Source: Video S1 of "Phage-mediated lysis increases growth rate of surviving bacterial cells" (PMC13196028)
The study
The authors use two Escherichia coli strains carrying a lambda prophage, one wild-type and one temperature-sensitive that is induced to lyse at 38 °C, and ask how lysis of part of a population affects the growth of the cells that do not lyse.

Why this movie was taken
It is an example of the mother machine data used to measure single-cell growth rates from cell elongation. Wild-type lysogens constitutively expressing GFP (green) sit in a narrow dead-end side chamber (25 µm long, 1.1 µm wide) that opens to a main channel supplied with filtered culture supernatant at 38 °C. Three supernatants were used, from cultures with or without lysing cells; which one is shown here is not stated. Left: microscope image, apparently GFP over phase contrast. Right: white on black, apparently the automated segmentation of the same cells. One frame every 5 min; printed clock 00:00 to 05:55 h. Only the final 6 h of each 12 h recording were analysed. 100× objective; scale bar 2 µm.

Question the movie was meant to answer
How do individual cells in the chamber elongate and divide over time, and can they be outlined well enough to measure it?

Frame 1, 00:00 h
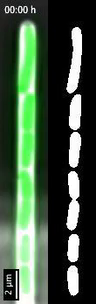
Each *E. coli* lysogen here grows by inserting new wall along its sides, keeping its width nearly constant, then builds a septum at mid-cell and splits into two sisters. The dead-end chamber forces this growth into one line: the mother cell at the closed end stays put, while its descendants are pushed toward the main channel, where nutrients enter by diffusion and surplus cells are washed away. The lambda prophage normally stays silent under its CI repressor, and because these cells carry the wild-type prophage, 38 °C alone should not induce them. The experiment therefore asks how material in the supernatant, possibly released by lysed neighbours, changes elongation in cells that survive.

At the start, seven intact cells retain GFP, so none has visibly lysed. The mother is roughly 4.8 µm long, about twice its neighbours, and shows no clear constriction; it is probably late in its cycle. The others, about 2–2.6 µm, look recently divided. The fourth and fifth still touch at narrow poles in the segmentation, suggesting sisters that are just separating. GFP looks weaker toward the open end, but the bright phase background there makes a real expression difference uncertain. One frame cannot give a growth rate.

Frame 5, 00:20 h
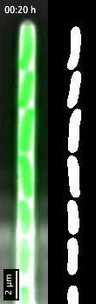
The mother completes a division: it elongates from about 4.8 to 5.1 µm as one rod by 00:05 h, then appears at 00:10 h as two cells of about 2.8 and 2.4 µm, a split close to mid-cell. This supports the late-cycle reading; FtsZ-driven septation probably finished within that window. Both daughters lengthen without visible delay. Their older neighbours also grow by roughly a fifth in 20 min at near-constant width, implying a doubling time of about 65–85 min, a rough estimate from such a short window.

The fourth and fifth cells, suspected sisters, have separated by 00:05 h. Growth of the whole line pushes descendants outward, and the outermost cell leaves the view; none shows lysis. The fifth cell's GFP pales within 5 min of moving outward, too fast for dilution of a stable protein by growth, so the bright background there probably explains the gradient rather than expression.

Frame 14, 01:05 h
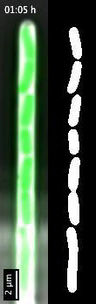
All four innermost cells elongate steadily and reach division at different times, so each runs its own cycle. By 00:50 h the mother's sister narrows near its middle, and at 00:55 h it is outlined as two daughters of about 2.1 and 1.6 µm, an off-centre split. The mother grows from about 3.2 to 4.5 µm and pinches by 01:00 h, then is outlined as two 2.3 µm cells at 01:05 h, roughly 55 min after its last division. The third cell is now constricting at about 4.8 µm, while the fourth remains whole at a similar length.

Over 45 min these lineages give doubling times near 65–80 min, narrowing the earlier estimate only slightly. Similar rates along the line argue against strong nutrient depletion at the closed end.

The lengthening mother bows within the slightly wider chamber. The two outer cells vanish between 00:40 and 00:50 h, and a gap opens beyond the mother, then closes; channel flow probably swept those cells out and loosened the line. No lysis is seen among the cells that stay.

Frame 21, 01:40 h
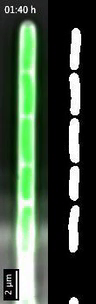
The five innermost cells spend this interval elongating between divisions, each widely enough spaced from birth that none shows a clear constriction. The mother and its sister lengthen from about 2.4 to 3.1 µm in 35 min, and the next three grow by a third or more at nearly constant width. That gives doubling times of roughly 70–95 min, slowest for the innermost pair; the earlier 70–80 min range was slightly too narrow, but outlining error could explain much of the spread.

The unequal sisters grow from 2.3 and 1.9 µm to about 3.3 and 2.6 µm. The longer cell adds more length, as expected if growth scales with the biosynthetic and wall-building capacity it inherited.

Farther out, the constricting cell is outlined as two by 01:10 h, and the outermost cell splits by 01:15 h. Its daughters are gone by 01:20 h; a gap opens beyond the third cell and then closes. By 01:40 h the sixth cell has moved toward the exit or left. Flow probably removes these cells, as no lysis is visible.

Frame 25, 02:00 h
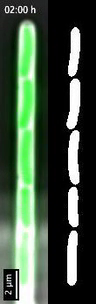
All five retained lysogens keep elongating, and none completes a division or shows a clear constriction. The mother and its sister lengthen from about 3.1 to 3.6 µm, and the third cell from 3.2 to 3.9 µm at nearly constant width, giving doubling times near 70–85 min. The fourth and fifth appear slower, around 90–110 min, but outlining error over 20 min could produce that difference.

The mother is now 55 min past birth, its full previous cycle, yet still undivided. It was born smaller this time, about 2.3 rather than 2.8 µm, so it probably has more growing to do; in other *E. coli* work, cells grow by a roughly constant size from birth to division, whatever their birth size (PMC4672070).

The unequal sisters, third and fourth in line, diverge further, to 3.9 and 2.9 µm. Growth adds up along the line, carrying the fifth cell outward by about 2.4 µm. The sixth leaves the view by 01:45 h, and no retained cell lyses.

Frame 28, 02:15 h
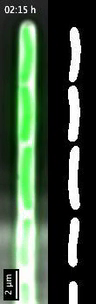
All five lysogens keep elongating, and none of the four wholly in view completes a division or shows a clear constriction. The mother and its sister lengthen from about 3.6 to 4.0 µm and the third cell from 3.9 to 4.5 µm. The fourth grows from 2.9 to about 3.5 µm, so its apparent slowness last interval was probably outlining error. Since 01:40 h, doubling times have been about 70 min for the third and fourth cells and 85–100 for the innermost pair, possibly a mild slowing at the closed end.

The mother, 70 min past birth, has already outlasted its previous cycle. It has added about 1.6 µm, against roughly 1.8 µm last time, so the delay still fits a fixed added length rather than a fixed timer.

After 02:10 h the fifth cell shifts outward by about 2 µm in 5 min, more than growth alone explains, leaving gaps on either side of the fourth. Flow at the chamber mouth is probably drawing the outer cells away; no cell visibly lyses.

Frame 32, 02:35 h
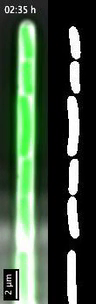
The mother divides again, and the third lysogen follows. The mother bows more as it lengthens to about 4.2 µm, then by 02:25 h it is two daughters of about 2.1–2.2 µm meeting at an angle, so the finished septum probably acts as a hinge. By 02:35 h they lie nearly in line at about 2.4 µm each. The cycle took about 80 min rather than 55, yet again added just under 2 µm.

The third cell weakens a strict fixed-addition rule. Born at about 2.1 µm, it reaches 5.4 µm before being outlined as two cells of about 2.6 and 3.1 µm at 02:35 h, having added over 3 µm in about 100 min. Its growth kept a doubling time near 70 min, so septation, not elongation, was probably late.

The mother's sister, 90 min old, remains whole and lengthens only from about 4.0 to 4.3 µm, noticeably slower than its neighbours; the cause is unclear. The former fifth cell leaves the view by 02:25 h, and no retained cell lyses.

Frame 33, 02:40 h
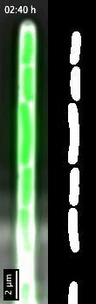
The line of lysogens loosens and slides outward. The mother itself moves about 0.4 µm off the closed end and tilts the other way; no cell lies behind to push it, so fluid movement or free play in the slightly wider chamber probably shifted it. The sixth cell moves out by about 2.3 µm, far more than growth in the line can supply, widening the gap beyond the fifth; flow at the mouth is again the likely cause.

The newly divided pairs stay outlined as separate cells and keep elongating. The mother and its new sister reach about 2.4 and 2.5 µm, and the third cell's two daughters about 2.7 and 3.2 µm. One frame is too short to rank their growth.

The mother's older sister, now third in line, is still whole at about 4.4 µm, without clear constriction 95 min after birth. It has added only about 1.9 µm, close to what the mother added before each of its own divisions. Its long wait so far can therefore follow from slow growth alone; a separate fault in septation is not needed. No cell visibly lyses.

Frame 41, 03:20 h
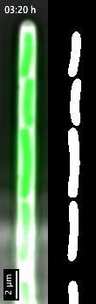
The mother's older sister, third in line, now grows unlike the rest. About 135 min after birth it is still one rod without clear constriction, creeping from about 4.4 to 5.1 µm in 40 min, a doubling time near 200 min. The mother and its newer sister, nearer the closed end, grow from about 2.4 to 3.3 and 2.5 to 3.4 µm, doubling in roughly 90–95 min, while the next two cells outward take about 65 min. Nutrient depletion might explain a mild inward slowing, but not this outlier between faster neighbours; damage or stress in that one cell is more likely. The missing division is weaker evidence: the cell has added about 2.7 µm, and the third cell added over 3 µm before dividing at 02:35 h. An SOS response can block FtsZ in *E. coli* and induce lambda, but nothing here reports it, and the cell has not lysed.

No retained cell divides. The mother returns to the closed end by 02:55 h and is off it again at 03:20 h, so its displacement is reversible play. The sixth cell leaves by 02:55 h, and the fifth jumps outward about 2 µm after 03:15 h, probably drawn by flow.

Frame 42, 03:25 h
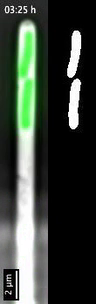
The mother's older sister, the slow, undivided third cell, has probably lysed. Within 5 min its GFP and outline are gone, and faint, dark, non-fluorescent material lies in irregular patches mainly where its outer half had been, as expected if its envelope ruptured and GFP escaped. Growth had slowed since about 02:15 h, 65–70 min earlier; heat-induced wild-type lambda lysogens took about 65–84 min to lyse, depending on medium (PMC3166277), so spontaneous induction fits the timing. In lambdoid lysogens, RecA stimulates CI self-cleavage (PMC3564112), and holin, endolysin and spanins then rupture the cell (PMC10865782), with no temperature-sensitive repressor needed. But lambda lysis usually leaves a ghost that stays rod-shaped at least briefly (PMC10865782), and none is seen; overproduced SulA alone can also lyse *E. coli* (PMC8123628). The burst was not caught, so phage remains a guess, and washout leaving debris is possible.

The fourth and fifth cells also disappear. They had been growing fast, so they were probably carried out by flow once the line was broken, perhaps helped by the burst, although their lysis cannot be excluded.

The two innermost cells keep GFP and intact outlines, now about 3.4 and 3.6 µm, and show no immediate harm; lambda lysogens are immune to superinfection by lambda (PMC9168506).

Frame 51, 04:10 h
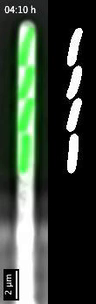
The two surviving lysogens divide almost together, and the mother speeds up after the probable lysis. It lengthens from about 3.4 to 4.5 µm by 03:50 h, doubling in roughly 65–70 min rather than the 95–105 of its cycle until then. Its sister grows from 3.6 to 4.6 µm, doubling in about 75–80 min against 75–85 before, so it hardly changes. With the outer cells gone, less competition for nutrients diffusing inward could explain the mother's gain, but a shared cause should act on both, so cell-to-cell variation remains likely.

Both narrow near mid-cell at 03:50 h and are outlined as four cells at 03:55 h. Having been born together at similar size, the sisters finish matching cycles of about 90 min, each adding roughly 2.4 µm. In both, the daughter inheriting the older pole is slightly longer, about 2.5 against 2.1 µm. By 04:10 h all four have grown to about 2.5–2.9 µm and tilt within the slightly wider chamber.

Dark debris persists beyond them in the same place, its darkest part against a small wall irregularity that was there before the cell was lost, so it is probably caught on the wall. No survivor visibly lyses in 45 min beside it, consistent with CI immunity, though phage exposure is not shown.

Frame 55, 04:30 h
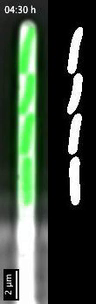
The four surviving lysogens now elongate at matching rates. The mother and the outermost cell grow from about 2.8 to 3.4 and 2.9 to 3.5 µm in 20 min, and the two between them from 2.5 to about 3.0 µm. All four double in roughly 65–80 min, so the inward slowing seen before the probable lysis has not returned. With only four cells sharing the chamber, nutrients probably reach the closed end easily, though a change in the supernatant reaching these cells cannot be excluded.

None divides or shows clear constriction. Each is only about 35 min past birth and has added roughly 0.8–1 µm, less than half the previous cycle's increment. The cells straighten and spread outward by 04:15 h, then tilt again, which is reversible play rather than growth.

Most of the dark debris disappears after that outward shift, as the outermost cell slides into its place, leaving only faint specks nearer the mouth. The mark that remains on the wall belongs to the chamber, since it was there from the start. The debris was therefore held only loosely and was probably displaced and washed out. No survivor lyses.

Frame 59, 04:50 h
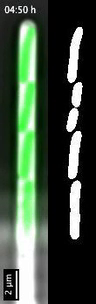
All four surviving lysogens keep elongating, and the second is outlined as two cells at 04:50 h, although this division is doubtful. It grows from about 3.0 to 3.6 µm as one rod, and the new outlines, about 1.8 µm each, meet near mid-cell, where a septum should form. Yet its GFP still runs through without a clear notch. At 55 min past birth it has added only about 1.5 µm, less than the roughly 1.8–2.3 µm the mother added before its earlier divisions. Either septation came early, or the segmentation split an undivided cell; if so, this step would falsely end its elongation record.

The mother reaches about 4.0 µm, the third 3.5 µm and the outermost 4.2 µm, none clearly constricting. Doubling times are near 70–85 min across the line, so slowing at the closed end still has not returned. Growth accounts for most of the outermost cell's outward progress, with no abrupt jump by flow. No cell visibly lyses.

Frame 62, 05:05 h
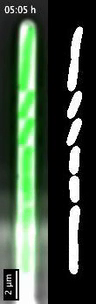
The second lysogen's division is real, so my suspicion of a segmentation error at 04:50 h was wrong: its GFP steps apart at mid-cell by 04:55 h, and by 05:05 h the daughters lie tilted as separate rods of about 2.1 µm. It therefore divided about 55–60 min after birth, having added only about 1.5 µm. The third cell grows from about 3.6 to 3.9 µm, then is outlined at 05:05 h as two of about 2.1 and 2.0 µm; its GFP remains nearly continuous, so septation there is probable.

The mother and outermost cell, sisters of those two, were born slightly longer yet remain whole 70 min after birth, at about 4.8 and 5.1 µm. A slight narrowing in the mother's outline may be an early constriction. All lineages double in roughly 70–75 min, so siblings differ mainly in division timing rather than elongation rate, probably reflecting variable FtsZ assembly or chromosome segregation. Growth pushes the line outward, and no cell visibly lyses.

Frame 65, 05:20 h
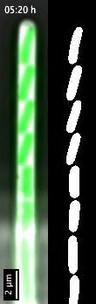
The mother divides, turning the slight narrowing seen at 05:05 h into a probable early septum. At 05:10 h it is outlined as two daughters of about 2.5 and 2.3 µm, and by 05:20 h they lie as separately tilted rods of about 2.6–2.7 µm each. Its cycle took about 75 min and added roughly 2.3 µm. The third cell's doubtful split is also confirmed: a gap opens in its GFP by 05:10 h and the daughters tilt apart at 05:15 h.

The outermost lysogen lengthens to about 5.6 µm before being outlined as two at 05:20 h; its pale GFP shows no clear break, so this division is only probable. If real, all four cells born near 03:55 h have divided, but over 30 min and after adding about 1.5 to 3.1 µm. Their similar elongation rates point to loosely timed septation rather than unequal nutrition.

The newer daughters grow without visible delay, from about 2.1 to 2.4 µm. Growth accounts for the outward push, and no cell visibly lyses.

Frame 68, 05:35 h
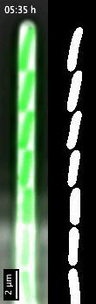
All six innermost lysogens elongate together between divisions, and none shows a clear constriction. The mother lengthens from about 2.7 to 3.3 µm, its newer sister from 2.6 to 3.0 µm, and the next four from about 2.3–2.4 to 2.6–2.8 µm. Doubling times scatter between about 55 and 90 min, with outlining error large over 15 min, but the mother is among the fastest, so slowing at the closed end remains absent. The third and fourth cells are only 45 min past birth and have added about 1 µm, so their lack of division is not yet a delay.

The outermost lysogen's probable division is confirmed: its GFP is interrupted between the two daughters at 05:25 h. The outer daughter leaves by 05:35 h, probably carried off at the mouth.

The tilted cells partly absorb growth until 05:30 h, then straighten, and the fifth moves about 1 µm outward in 5 min. Its total displacement still roughly matches growth behind it, so flow need not be invoked. No cell visibly lyses.

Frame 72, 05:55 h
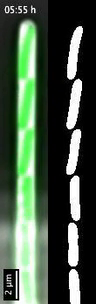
All six retained lysogens elongate to the movie's end without a new division or clear constriction. The mother lengthens from about 3.3 to 4.0 µm, its newer sister from 3.2 to 3.8 µm, and the third to fifth cells from about 2.8–2.9 to 3.3–3.5 µm. Doubling times of roughly 65–80 min along the line suggest that wall and cytoplasm synthesis remain similar even at the closed end.

The third and fourth cells are 65 min past birth, already beyond their parent's 55–60 min cycle. Born small, they have added about 1.6 µm, close to its increment, so this again argues against a fixed timer and for size-linked but loose division control.

The fifth cell moves outward about 2.6 µm, matching growth behind it. The seventh instead jumps about 2 µm by 05:40 h, opening a gap, and is gone by 05:50 h, probably drawn out by flow. No cell visibly lyses; the probable lysis before 03:25 h remains the only candidate.

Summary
Each *E. coli* lysogen lengthens by inserting wall along its sides at nearly constant width, then septates near mid-cell. The mother stays near the closed end while growth pushes its descendants toward the channel, where flow probably removes them. The mother divided at about 00:10, 01:05, 02:25, 03:55 and 05:10 h, in cycles of about 55, 80, 90 and 75 min, adding roughly 1.8–2.3 µm each time. Most cells doubled in length in 65–95 min.

One cell departed from this pattern. The mother's sister, born at 01:05 h, slowed after about 02:15 h to a doubling time near 200 min and was still undivided at 135 min. By 03:25 h its GFP was gone and dark debris remained, so it had probably lysed, although the burst itself was not caught. The two innermost cells survived, divided at 03:55 h, and founded the four lineages that divided again between 04:50 and 05:20 h. Six cells were growing without new divisions at the end.

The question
The movie answers the question clearly for the inner cells: they elongate steadily, divide near mid-cell on independent schedules, and are outlined well enough to measure. The frames from 01:40 to 02:15 h and from 04:10 to 05:55 h show this best. The answer is only partial for outer cells, which pale against the bright background and leave early. Outlines sometimes split cells before their GFP clearly separates (04:50, 05:05 and 05:20 h), but later frames confirmed all three divisions. Short intervals give noisy rates. One chamber in an unnamed supernatant cannot show how lysis products affect growth.

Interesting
1. A slow cell disappeared between 03:20 and 03:25 h, 65–70 min after its growth slowed. Spontaneous wild-type prophage induction fits that delay, since induced lambda lysogens take about 65–84 min to lyse, depending on medium (PMC3166277). Its lack of division is weaker evidence: it had added about 2.7 µm, within the range other cells added before dividing. No rod-shaped ghost was seen, and SulA overproduction can lyse *E. coli* without phage (PMC8123628). I am fairly confident it died, but much less sure of phage. An SOS reporter, a lambda late-promoter reporter, prophage-free and *recA* controls, and imaging every few seconds would test this.

2. Cells born at 03:55 h elongated at similar rates, yet divided over 30 min after adding about 1.5–3.1 µm. Septation may vary independently of growth, through FtsZ assembly or chromosome segregation. The spread is clear, but its cause is a guess. Labelled FtsZ and nucleoids across many chambers would test it.

3. The mother doubled in about 95–105 min in the cycle before the probable lysis and about 65–70 min after it, and lasting slowing at the closed end did not return even with six cells; its sister changed little. Less competition, material released by the dead cell, or chance could explain this; my confidence is low. Comparing chambers after lysis with chambers emptied by flow alone, in each supernatant, would separate these.

